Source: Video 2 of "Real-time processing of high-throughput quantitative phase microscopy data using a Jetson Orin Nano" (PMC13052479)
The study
The authors build a processing pipeline on a small embedded GPU computer for holographic cytometry, a label-free method that images cells flowing through a microfluidic channel by measuring the phase delay of light passing through them. The main samples are human red blood cells.

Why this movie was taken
It belongs to a calibration of the phase measurement. No cells are filmed; the objects are polystyrene beads of 5.1 µm nominal diameter, carried by flow. Colour represents phase delay in a processed phase map, not fluorescence; no colour bar is printed. The video has not been digitally refocused. It is a single very wide, narrow panel. The system's camera runs at 300 frames per second with pulsed laser illumination; the movie has 300 frames and is played at 30 frames per second, but the real interval for this bead run is not stated. No clock or scale bar is visible; from the paper's pixel size the full field would be roughly 830 by 19 µm, if it is shown uncropped.

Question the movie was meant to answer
How do beads of known size appear in the processed phase maps as they flow through the field of view, and can they serve to check the system's measurements?

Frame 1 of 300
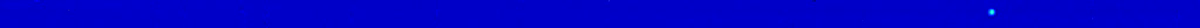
The system here is physical, a stand-in for cells: rigid polystyrene spheres, nominally 5.1 µm across, carried by liquid through a microfluidic device. Polystyrene has a higher refractive index than water-based media, so light crossing a bead is delayed relative to light crossing the surrounding fluid. The delay depends on the path length through the bead and on the index difference, so an ideal sphere should give a round phase profile, highest at its centre and falling to the background at its rim.

A red blood cell delays light in a similar way, mainly through its haemoglobin, but its biconcave shape, deformability and haemoglobin content vary. Beads remove most of that variation. The run therefore tests whether an object of known size keeps the expected phase and shape as it is carried along, although without digital refocusing, a bead away from the focal plane may look blurred or altered.

In earlier holographic cytometry, cells flowed through parallel channels 40 µm wide (PMC8465484), so this very wide field may span many channels. At the start it is nearly empty. A single compact, roughly round object, almost certainly one bead, stands out with higher phase delay against nearly uniform fluid. Its apparent width of a few micrometres, by the estimated scale, fits the nominal size only roughly. The close-up holds just background, whose evenness suggests a flat phase baseline. One frame cannot show flow direction or speed.

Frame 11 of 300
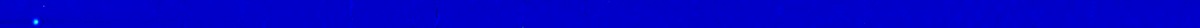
The beads are being carried across the short dimension of the field, so the long, narrow view is a slice across the stream, not a length of it. The first bead leaves by about frame 9. A second, far from it along the slice, enters from the opposite edge around frame 2 and has nearly crossed by frame 11, so the bead in the current frame is not the one noted earlier.

The slice probably crosses many parallel channels. Faint, unsteady lines run along the flow in pairs that repeat about every 59 µm by the estimated scale, leaving lanes about 41 µm wide with gaps of about 17 µm. That lane width matches the 40 µm channels of earlier holographic cytometry (PMC8465484), so the lines are probably channel side walls. Both beads keep inside lanes.

Both advance about 1.7 µm per frame, in even steps with almost no sideways drift, as expected for particles riding laminar flow. They lie in different channels, each well away from its side walls, so their matching speeds do not show that flow is uniform over that distance.

The second bead stays compact and round. Its peak phase fluctuates modestly, and its faint surrounding rings are probably diffraction from slight defocus. A rigid bead should not change, so this fluctuation more likely reflects measurement and pixel sampling.

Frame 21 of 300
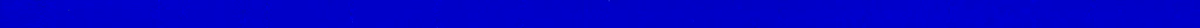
The stream carries the second bead out by about frame 14, just as a third enters from the opposite edge on almost the same line. Both are partly visible at once, and the third then crosses fully by itself, so it is a separate bead and not a wrapped-around copy made by the processing.

The third bead moves about 3.5 µm per frame by the estimated scale, roughly twice the second bead's pace. The two ride the same channel within about 1 µm of the same line, so distance from the side walls cannot separate them. The likeliest cause is depth: in laminar channel flow, liquid near mid-depth outruns liquid near the floor and roof. The channel's depth is not stated, and beads could differ in height only if it is clearly deeper than one bead. Its slightly stronger peak and clearer rings fit a different focal height, though size variation or pixel sampling could contribute. A change in flow, or dropped frames, could also mimic the speed difference.

By frame 21 the phase there is back to baseline, with no lasting trace of either bead.

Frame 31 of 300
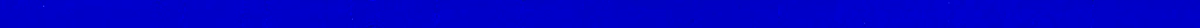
The flow carries a close pair of beads through the slice, and the pair turns as it goes. In frame 26 the two spheres sit obliquely, only about 3.6–4 µm centre to centre by the estimated scale, less than one bead diameter. By frame 29 the rear sphere has drawn almost level with the front one and the centres are about 2.6 µm apart in projection. Their spacing along the flow shrinks from nearly 3 µm to about 0.5 µm while their sideways spacing stays near 2–2.5 µm.

Rigid spheres cannot overlap, so the close centres suggest that one lies partly above the other, with the rear sphere in faster liquid. If so, the channel is deeper than one bead, which supports the idea that depth affects speed. The sphere nearer the side wall is the one catching up, so shear across the channel's width alone would not explain it. Either a stuck doublet is tumbling in the depth shear, or one bead is overtaking another; the movie cannot separate these. The pair's phase peak rises as the spheres overlap in projection, as expected when light crosses parts of both, though focus may contribute and may also distort the apparent spacing.

A distant single bead crosses at about 2.8 µm per frame and stays round. By frame 31 all have left, and the baseline returns. Clustered beads would bias single-bead calibration unless excluded.

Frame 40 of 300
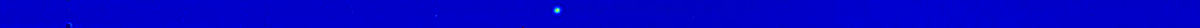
The stream carries two objects that delay light in opposite ways. Near one end of the slice, an object enters by frame 34 and has nearly left by frame 40. Its core reads below the fluid baseline inside an incomplete bright rim. The reversed core lasts through the crossing, so it is not a momentary fluctuation.

A rigid polystyrene sphere should not delay light less than water does. This is probably a bead far from focus, or one whose steep phase was unwrapped incorrectly; a bubble or low-index droplet remains possible. The second bead, which enters around frame 37, keeps the expected bright, compact peak.

By the estimated scale, the reversed object moves about 3.1 µm per frame and the normal bead about 1.8 µm. That fits different depths, and so different focus, but they are far apart laterally, so local flow could also differ. Without refocusing, such reversed objects would corrupt a calibration unless they are rejected.

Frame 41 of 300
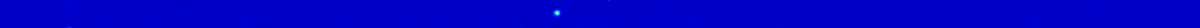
The stream simply carries the remaining bead one step further across the slice. It advances about 1.7 µm by the estimated scale, with no clear sideways drift, which matches its earlier pace of about 1.8 µm per frame and is what steady laminar flow should give. It keeps its compact, bright phase peak, as a rigid sphere should while its depth, and so its focus, stays nearly constant.

The object with the reversed core is now all but gone, leaving only a faint trace at the exit edge, so its nature remains unresolved.

The bead-free fluid stays even. Its baseline reads very slightly lower than one frame earlier, by about the same amount throughout the close-up. No particle passes there, so this is probably a small offset from processing or video encoding and not a change in the liquid. It is a reason to measure each bead's delay against the fluid beside it in the same frame.

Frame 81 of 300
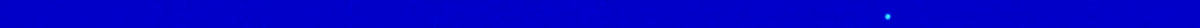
The stream carries beads through in bursts, often as doublets or clusters, with empty fluid between. The bead from frame 41 is gone by frame 48. Another then advances about 1.8 µm per frame by the estimated scale. By frame 61, a doublet, a larger cluster and a single bead occupy the slice together, each in a different channel. The cluster delays light most, as expected where spheres overlap along the light path, although unwrapping errors could add to it. The doublet lies along the flow and keeps its spheres about 4 µm apart as it moves at about 3.6 µm per frame, which favours adhesion over chance proximity.

While the cluster is present, bead-free fluid level with it reads lower for roughly 200 µm to either side, across several channels, and this is gone by frame 68. This is probably line-wise background correction, pulled down by the strong phase. Fluid beside a bead can therefore itself be biased.

Near frame 74, an oblique doublet and two singles cross. The doublet moves about 3 µm per frame with a steady spacing near 4.8 µm while its axis turns, the sphere nearer mid-channel catching up with the one nearer the side wall. That is what shear across the channel's width would do to a stuck pair. One single advances about 3.5 µm per frame while another manages only about 1.4 in the same frames, so the range of speeds is not made by dropped frames. Both ride well away from their side walls, so depth or differences between channels remain likely causes.

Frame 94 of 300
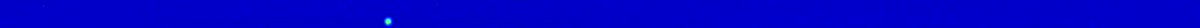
The stream carries out the slow bead and brings in a faster one about 350 µm away across the slice, in another channel. The slow bead keeps its pace of roughly 1.3–1.4 µm per frame and is leaving at frame 87. The new bead, inside by frame 90, advances about 2.8 µm per frame by the estimated scale, in even steps with no clear sideways drift. Both ride about 17 µm from their nearest side wall, so wall distance does not explain the difference; depth probably does, although the channels themselves could flow at different rates.

The faster bead delays light more and looks wider. Focus may contribute, but so may place in the field: all the singles so far toward the new bead's end of the slice have shown stronger peaks than those toward the slow bead's end. A tilted focal plane or uneven imaging could do this, as could a real size difference. Simple blur would lower a peak while widening it, so blur alone does not explain the slow bead's lower, narrower profile. One unrefocused view cannot decide, which limits peak phase as a size check.

Elsewhere, faint mottling stays at one place while beads move, so it is not suspended particles. Its strongest parts follow the evenly spaced channel-wall lines; the rest is probably fixed optical or processing noise.

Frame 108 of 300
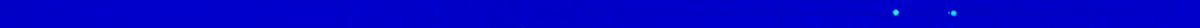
The stream carries two beads in neighbouring channels at very different speeds. They lie about 40 µm apart across the slice, yet by the estimated scale the later arrival advances about 3.5 µm per frame and draws level with the other, which moves at about 1.4–1.5. A channel-wall line runs between them. The slow bead's centre rides only about 3.7 µm from its side wall, little more than one radius, where laminar flow is slow; the fast bead rides near the middle of its channel. Distance from the side wall is therefore a sufficient explanation, and this contrast does not test depth.

A fairer comparison is with the slow bead that left near frame 87. It used the same channel as the present fast bead and also kept well away from the side walls, yet moved at only about 1.4 µm per frame. That still points to depth, unless the flow changed between them.

A third bead, gone by frame 106, moves at about 3.4 µm per frame and looks broader and stronger in phase. The other fast bead stays compact, so speed alone does not predict phase appearance.

Near one end, a compact object reading below the fluid baseline, as deeply as the reversed object near frame 35, drifts at about 2 µm per frame. Its motion shows it is carried by flow, but its identity stays uncertain. The specks beside the slow bead lie on the wall line and are probably phase errors there, since one appeared on that line in frame 96 without a bead.

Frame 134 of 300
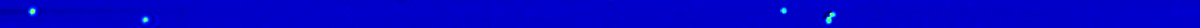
The stream delivers another burst of singles and a close pair, and this pair better supports adhesion than the one near frame 30. Between frames 130 and 134, its spheres stay about 4.5–4.9 µm apart by the estimated scale, while their sideways spacing roughly halves and their spacing along the flow more than doubles. Independent beads on straight laminar paths should keep their sideways spacing, so this is probably a stuck doublet turning. The pair rides close to a side wall, and its sphere nearer mid-channel moves ahead, as shear across the channel would drive. A patch below baseline beside it probably reflects defocus or an unwrapping error.

In the same channel, a single bead rides about 3.7 µm from the opposite side wall and advances only about 1.2 µm per frame, against roughly 2 for the doublet. The two slowest singles so far near a wall, this one and the one at frame 108, sit at this same distance, so drag near the side wall probably sets their pace. Between frames 119 and 122, two singles only about 3 µm apart sideways, in one channel, move at about 2.5 and 3.0 µm per frame, the one nearer mid-channel gaining on the other. Two beads near one end reach about 3.6–3.7.

One of these newly arrived beads has a strong, ringed peak roughly 5 µm wide near its base, close to nominal size. Fluid level with it reads lower, so single beads, not only clusters, may bias the line-wise background. A faint speck recurs at one spot without travelling, as an artefact would.

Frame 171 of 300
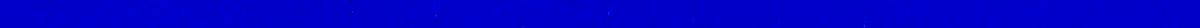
The stream keeps running at its earlier range of speeds while delivering beads more sparsely, and by frame 171 the slice holds only fluid. The slow single, hugging its side wall, advances about 1.2 µm per frame by the estimated scale. A new arrival about 55 µm away, in the next channel and about twice as far from its wall, advances about 2.7. A bead near one end reaches about 3.8. The thinning therefore probably reflects uneven bead supply rather than slowing flow.

Around frames 151–155, an oblique pair crosses with its spheres about 5–5.7 µm apart, close to one diameter. Their sideways spacing falls from about 5.4 to 3.5 µm while their spacing along the flow doubles, with the sphere nearer mid-channel moving ahead. This again suggests a stuck doublet turning in the shear near a side wall, because separate beads on straight paths should keep their sideways spacing.

At frame 159, fluid level with a lone bead reads lower, mainly between it and the nearby end of the slice. Beads farther in show only a weak band, so the bias probably depends on position. An earlier version of this method removed residual background with a third-order polynomial fit (PMC8465484); if a similar fit is used here, its ends would be the most easily pulled. A faint spot near that end flips above and below baseline without travelling, which favours a fixed measurement artefact over a particle.

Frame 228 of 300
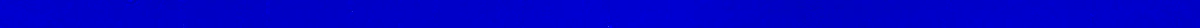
The stream carries its densest burst of singles so far, then a doublet and a large cluster, through the slice before clear fluid returns. At frame 180 six singles are inside or leaving at once, in different channels. Singles range from about 2 to 4.5 µm per frame by the estimated scale. The fastest, near frames 188, 198 and 214, ride near mid-channel and exceed the earlier maximum of about 3.9, so the flow has certainly not slowed and may have quickened a little; a more favourable depth would do the same.

Between frames 198 and 202, a pair moves on at about 2.7 µm per frame while its sideways spacing falls by about two fifths and its spacing along the flow more than doubles. The sphere nearer mid-channel leads, again suggesting a stuck doublet turning in the side-wall shear.

From frame 217 to about 225, a cluster about 16 µm across passes with at least five separate phase peaks. Its main peaks keep their arrangement over several frames, so it is probably an adhered aggregate, though unwrapping errors could split or hide spheres.

A low-phase band follows the cluster's level for about 150 µm or more to either side and is gone by frame 225. The cluster lies well inside the field, so total phase on a line probably matters as well as nearness to an end. Aggregates can therefore bias the baseline in neighbouring channels.

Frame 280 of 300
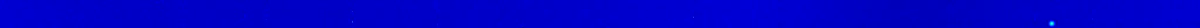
The stream first carries a large chain-like aggregate through the channel nearest one end, then returns to sparse, mostly single beads, with no bead evident at frame 254. The aggregate enters around frame 230 with two spheres side by side and others trailing behind them. By frame 234 it stretches about 17 µm along the flow with at least five phase peaks, and it leaves by about frame 238. Its parts keep their arrangement while moving together at about 4 µm per frame by the estimated scale, so the spheres are probably stuck together. At frame 237 only its tail remains at the exit edge.

Beside it, a single bead crosses between frames 229 and 232 at about 5.1 µm per frame, the fastest yet. Singles near frames 245–261 advance about 3.5–4, so the flow has not slowed.

The object in frames 262–267 delays light far more than a single bead. Its core is broken at first, then resolves into two peaks only about 2 µm apart along the flow. Rigid spheres cannot be that close side by side, so one probably lies partly above the other, in a channel deeper than one bead; an unwrapping error could also contribute. The current bead is small and compact, so peak phase still varies widely.

Fluid level with the aggregate and with the strong object reads much lower, while compact beads farther in show only weak bands. This supports both nearness to an end and total phase as contributors to the background bias.

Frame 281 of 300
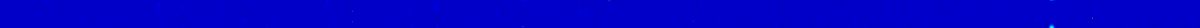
The stream carries the compact bead on to the exit edge. It has been advancing steadily at about 2.6 µm per frame by the estimated scale, within the earlier range of speeds, and is now cut off by the edge, so its lower visible phase says nothing about the bead itself.

A faint mark appears at the opposite edge, on the same line. It could be another bead arriving, but similar marks appeared opposite beads leaving near frames 8, 30, 57 and 170, and in those cases no bead entered there within the next few frames. It is therefore probably wrap-around, in which Fourier-based processing treats opposite edges as joined. Only a mark that travels inward would show a separate bead.

The bead-free fluid in the close-up now reads slightly higher throughout, the opposite of the frame 41 shift, and its faint mottling sharpens at the same moment. No particle passes there. Abrupt baseline steps have also come at frames 81, 161, 201 and 241, all multiples of forty frames after frame 1, so this is most probably a periodic refresh in the video encoding and not a change in the liquid or in the phase measurement. Absolute baseline values in this movie are therefore unreliable at that level.

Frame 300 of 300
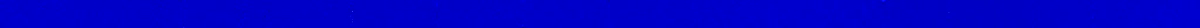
The stream carries three more single beads through before the slice empties again, and it shows no sign of slowing. By the estimated scale, one bead, followed from frame 286 to 292, advances about 3.2 µm per frame with almost no sideways drift. Another, about 130 µm away, moves about 4.0 between frames 290 and 294. A third, which crosses between about frames 285 and 290, also moves at about 4.0. All are within the range already seen. Each rides at least about 14 µm from its side walls, where laminar flow is fast, and their remaining differences fit different depths or different channels.

The mark opposite the departing bead at frame 281 was probably not an arrival: no bead follows on that line by frame 284, which favours wrap-around.

In the close-up, a speck flickers in place while no bead passes, as a fixed artefact would. Overall, isolated beads are useful checks of position and approximate size, but without refocusing, their peak phase is a weaker standard.

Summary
The system is physical: rigid polystyrene spheres stand in for cells and delay light more than the surrounding fluid. The slice crosses about 14 parallel channels, each about 41 µm wide by the estimated scale and separated by gaps of about 17 µm. Beads keep inside these lanes, and the width matches earlier holographic cytometry channels (PMC8465484).

Flow carries the beads across the narrow dimension with little sideways drift. Singles advance about 1.2 to 5.1 µm per frame. The two singles closest to a side wall (about 3.7 µm) are among the slowest (frames 108, 134), so side-wall drag matters. Beads in mid-channel still differ more than twofold (frames 9 and 17, in one channel), so depth probably matters too. After about frame 200 no single is slower than about 2.6, so the flow may have quickened.

Supply is uneven: bursts near frames 61, 134, 180 and 223 alternate with empty fluid. Several pairs turn as they travel (frames 73–76, 130–134, 151–155, 198–202), mostly with the sphere nearer mid-channel moving ahead. Large aggregates cross near frames 61, 221 and 234.

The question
The movie answers partly. Isolated beads mostly appear as compact, roughly round phase peaks on a nearly even baseline (frames 1, 40 and 94), sometimes with rings, and they can be followed as they cross. They can therefore check detection, tracking and approximate size. The authors' supplement reports 4.878 ± 0.384 µm from real-time processing, within 5% of the nominal size.

They are a weaker check of absolute phase. Peak phase falls steadily from one end of the field to the other, even for compact singles, so position or focus affects it. Two objects read below baseline (frames 34–40, 97–106), and fluid level with strong objects dips. The abrupt baseline steps at frames 41 and 281 belong to a forty-frame pattern and most probably come from video encoding. Without refocusing, a colour bar or a scale bar, absolute accuracy cannot be judged from the movie alone.

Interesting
First, side walls and probably depth set speed, so red blood cells in these channels might also differ in focus, shear and orientation. I am fairly confident about the side walls and less so about depth, because the channel depth is not stated. Overlapping pairs (frames 29, 265) suggest it exceeds one bead. Refocusing each object and plotting speed against depth and wall distance would test this.

Second, pairs probably adhere and tumble. In blood, touching or overlapping cells could likewise be counted as one cell with excess phase. I am moderately confident for pairs that keep their spacing while turning, less so for frames 26–29. Diluting, sonicating or adding surfactant should reduce true doublets.

Third, some objects lower the measured phase beside them. Singles near either end of the slice do so strongly (frames 134, 160, 181, 264), while farther in mainly aggregates do, over 150–200 µm and across channels. A cell there could yield too low a haemoglobin or dry-mass estimate. I am confident that the bands travel with objects, but less sure of the cause. Polynomial background fitting, used in earlier work (PMC8465484), is a candidate, since a fit is most easily pulled at its ends. Comparing maps processed without it, or adding simulated beads at varied distances from the ends, would test this.

